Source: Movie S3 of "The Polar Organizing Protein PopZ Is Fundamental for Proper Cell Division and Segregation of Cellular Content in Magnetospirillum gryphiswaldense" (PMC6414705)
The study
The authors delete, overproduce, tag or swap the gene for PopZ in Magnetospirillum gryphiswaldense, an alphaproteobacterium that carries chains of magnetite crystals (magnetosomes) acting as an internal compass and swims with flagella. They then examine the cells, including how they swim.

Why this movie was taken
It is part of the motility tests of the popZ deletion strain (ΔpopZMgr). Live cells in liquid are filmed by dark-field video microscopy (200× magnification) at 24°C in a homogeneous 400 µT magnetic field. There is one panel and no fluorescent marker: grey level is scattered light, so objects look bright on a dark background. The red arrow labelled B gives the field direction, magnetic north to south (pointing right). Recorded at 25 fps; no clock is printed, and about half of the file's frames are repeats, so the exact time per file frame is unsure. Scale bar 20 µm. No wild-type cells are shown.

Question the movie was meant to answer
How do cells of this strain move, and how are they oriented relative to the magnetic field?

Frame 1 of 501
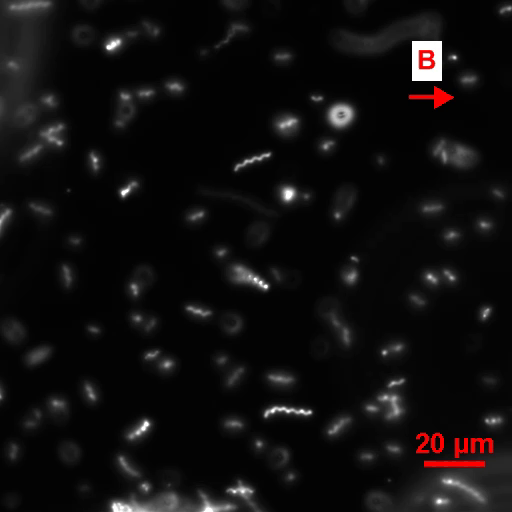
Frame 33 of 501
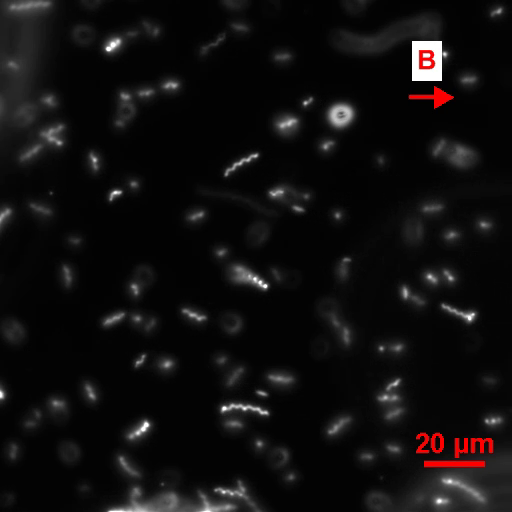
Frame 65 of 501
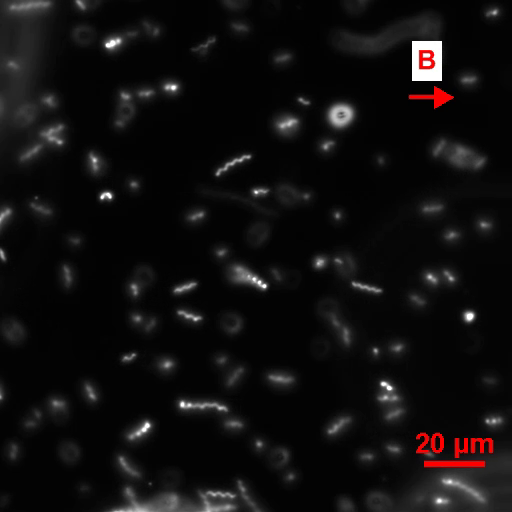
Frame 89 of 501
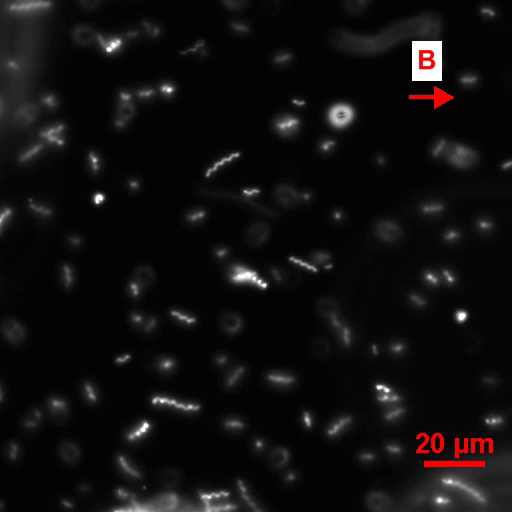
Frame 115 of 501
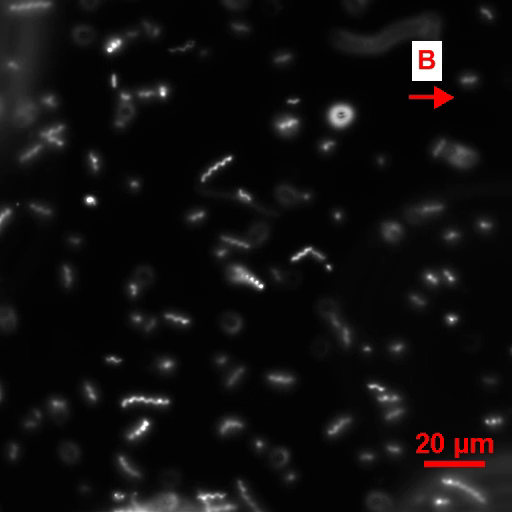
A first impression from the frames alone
An anchored helical cell slowly foreshortens and brightens, as if standing up out of the field plane. Frames show about five separate beads in a row beyond a blurred base at the start. The base stays put while the free tip retracts toward it by several micrometres. The beads crowd together, and by frames 443-501 only a short, very bright tail remains. Neighbouring fixed cells do not change focus or brightness, so a focus shift is unlikely. Inference: the cell is held at one end and pivots steeply, so its projected helix turns bunch up. A coherent axial magnetosome chain in a horizontal field should resist this. A weak moment, a chain oblique to the body, or a wall torque exceeding the magnetic one could permit it. The notes treat this object only as an obstacle.

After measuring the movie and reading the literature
One stuck spiral bacterium slowly tips upright
In one film, a single long spiral bacterium held at one end slowly tips out of the image plane; liquid creeping across the slide is the likeliest cause, but the film cannot separate that from the magnetic field's own pull.

The tests that would settle the cause are missing: no depth data, no field-off or reversed field, no flow-free chamber, no wild-type or non-magnetic cells. What follows separates what is seen in one cell from what is inferred.

Seen: one long helical cell, about 27° off the field at the start, keeps a blurred end fixed while its free tip retracts 7.8 µm. Mean bead spacing falls from 2.10 to 1.58 µm by frame ~411, in 3 of 3 gaps, before beads merge. This is foreshortening, not bead loss. Ten measured neighbours stay stable, so focus drift is rejected. The brightening is mostly concentration: saturated pixels rise about sixfold, summed light about 7% despite clipping.

The motion is uneven. Two steps, near frames 99-111 and 297-323, go with swimmers leaving or crossing the cell and make up 29% of the tip travel; over half follows after frame 323.

Inferred: liquid drift. After merging fragments, 25 of 27 slow tracks go left, while fast tracks split 8 left and 10 right. The free end points against this drift, so near-wall shear should turn it through vertical. One unattached helical cell also ends round and saturated (aspect ratio 6.8 to 1.1), so being held is not required.

Several results go against a confident flow story. Three of four long slow drifters never go end-on. Another held cell with its tip to the right shifts in the plane but does not tip up. Tip travel is too large for a straight pivot at the glow, so the cell bends, slides, or the glow is another cell. Torque is undecided: Fig 2B shows that longer cells carry proportionally more magnetosomes, so the field torque may equal or exceed my assumed shear torque. The field might even drive the turn if the moment points towards the base. I therefore put drift and shear at about 0.55 as main driver.

The reader's idea of a weak or oblique chain is possible but untested. The paper reports sometimes interrupted chains and says long cells are very well aligned. It does not report this event, and its tracking excludes objects below 2 µm/s.

Passive rotation of elongated bacteria by near-wall shear is known; pole-attached Caulobacter stands upright by pili. What remains new is a single held magnetotactic filament tilting, with cause unproven. It is mainly a caution for scoring alignment from such films.

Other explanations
1. The magnetic field itself turns the cell: if the held cell's moment points towards its base, it is near an unstable position and would be turned towards upfield, the same direction as drift. Neither polarity nor tilt sense is visible. ~0.15. (Would not explain the drift, and A is free.)
2. Swimmer knocks: about 6.9 of 23.8 px (29%) fall in the two contact-linked windows; 13.3 px follow after 323. Contributory; ~0.1 as main cause.
3. Sliding over a separate stuck blurred cell with tilt: fits the over-large tip travel; pure sliding is rejected because spacing shrinks. ~0.1.
4. Weak, interrupted or oblique magnetosome chain (reader's idea): permissive, not a drive. Fig 2A shows 'sometimes interrupted' chains, but Fig 2B shows long cells carrying more magnetosomes. Untested here; ~0.15 that it is needed, overlapping the others.
5. Active pulling or flagellar rotation of the held cell: no independent evidence, not excluded; ~0.05.
6. Focus or stage drift: rejected by 10 measured neighbours.
7. Shortening, lysis or bead loss: opposed by shrinking spacing and nearly constant summed light.

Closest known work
Nearest: PMC5082759 (opened), which reviews and simulates Jeffery orbits near a wall and cites Kaya & Koser for non-motile E. coli doing so. Same proposed mechanism; differs in free E. coli, controlled flow, no magnet.
PMC6668461 (opened): elongated objects and dead bacteria perform Jeffery orbits; the Jeffery term rotates bacteria away from the surface. Free cells, controlled flow.
PMC6581867 (opened): pole-attached Caulobacter stand upright under flow through pilus retraction. Same geometry, active cause.
PMC5472611 (opened): moments and helical drag of M. gryphiswaldense; no shear tilt found.
PMC9365388 (opened in passages): wall versus magnetic torque in confinement; no held-cell tilt found.
PMC12802323 (opened): searched words gave nothing relevant.
Left as new: one held magnetotactic filament tilting in a horizontal field, cause untested.

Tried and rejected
Focus/stage drift. Bead loss and shortening. Pure sliding. More scattered light (+7% only). Frame splice. Rigid straight pivot at the glow. My first claim that shear plausibly exceeds magnetic torque was withdrawn after Fig 2B. My '30 of 33' counted fragments; merged it is 25 of 27. Cell A helix periods after frame 400 (13.8 px) and at 371 are unreliable from saturation or overlap. Cell G's per-frame track was jittery. Mismatched phase-correlation windows were discarded.

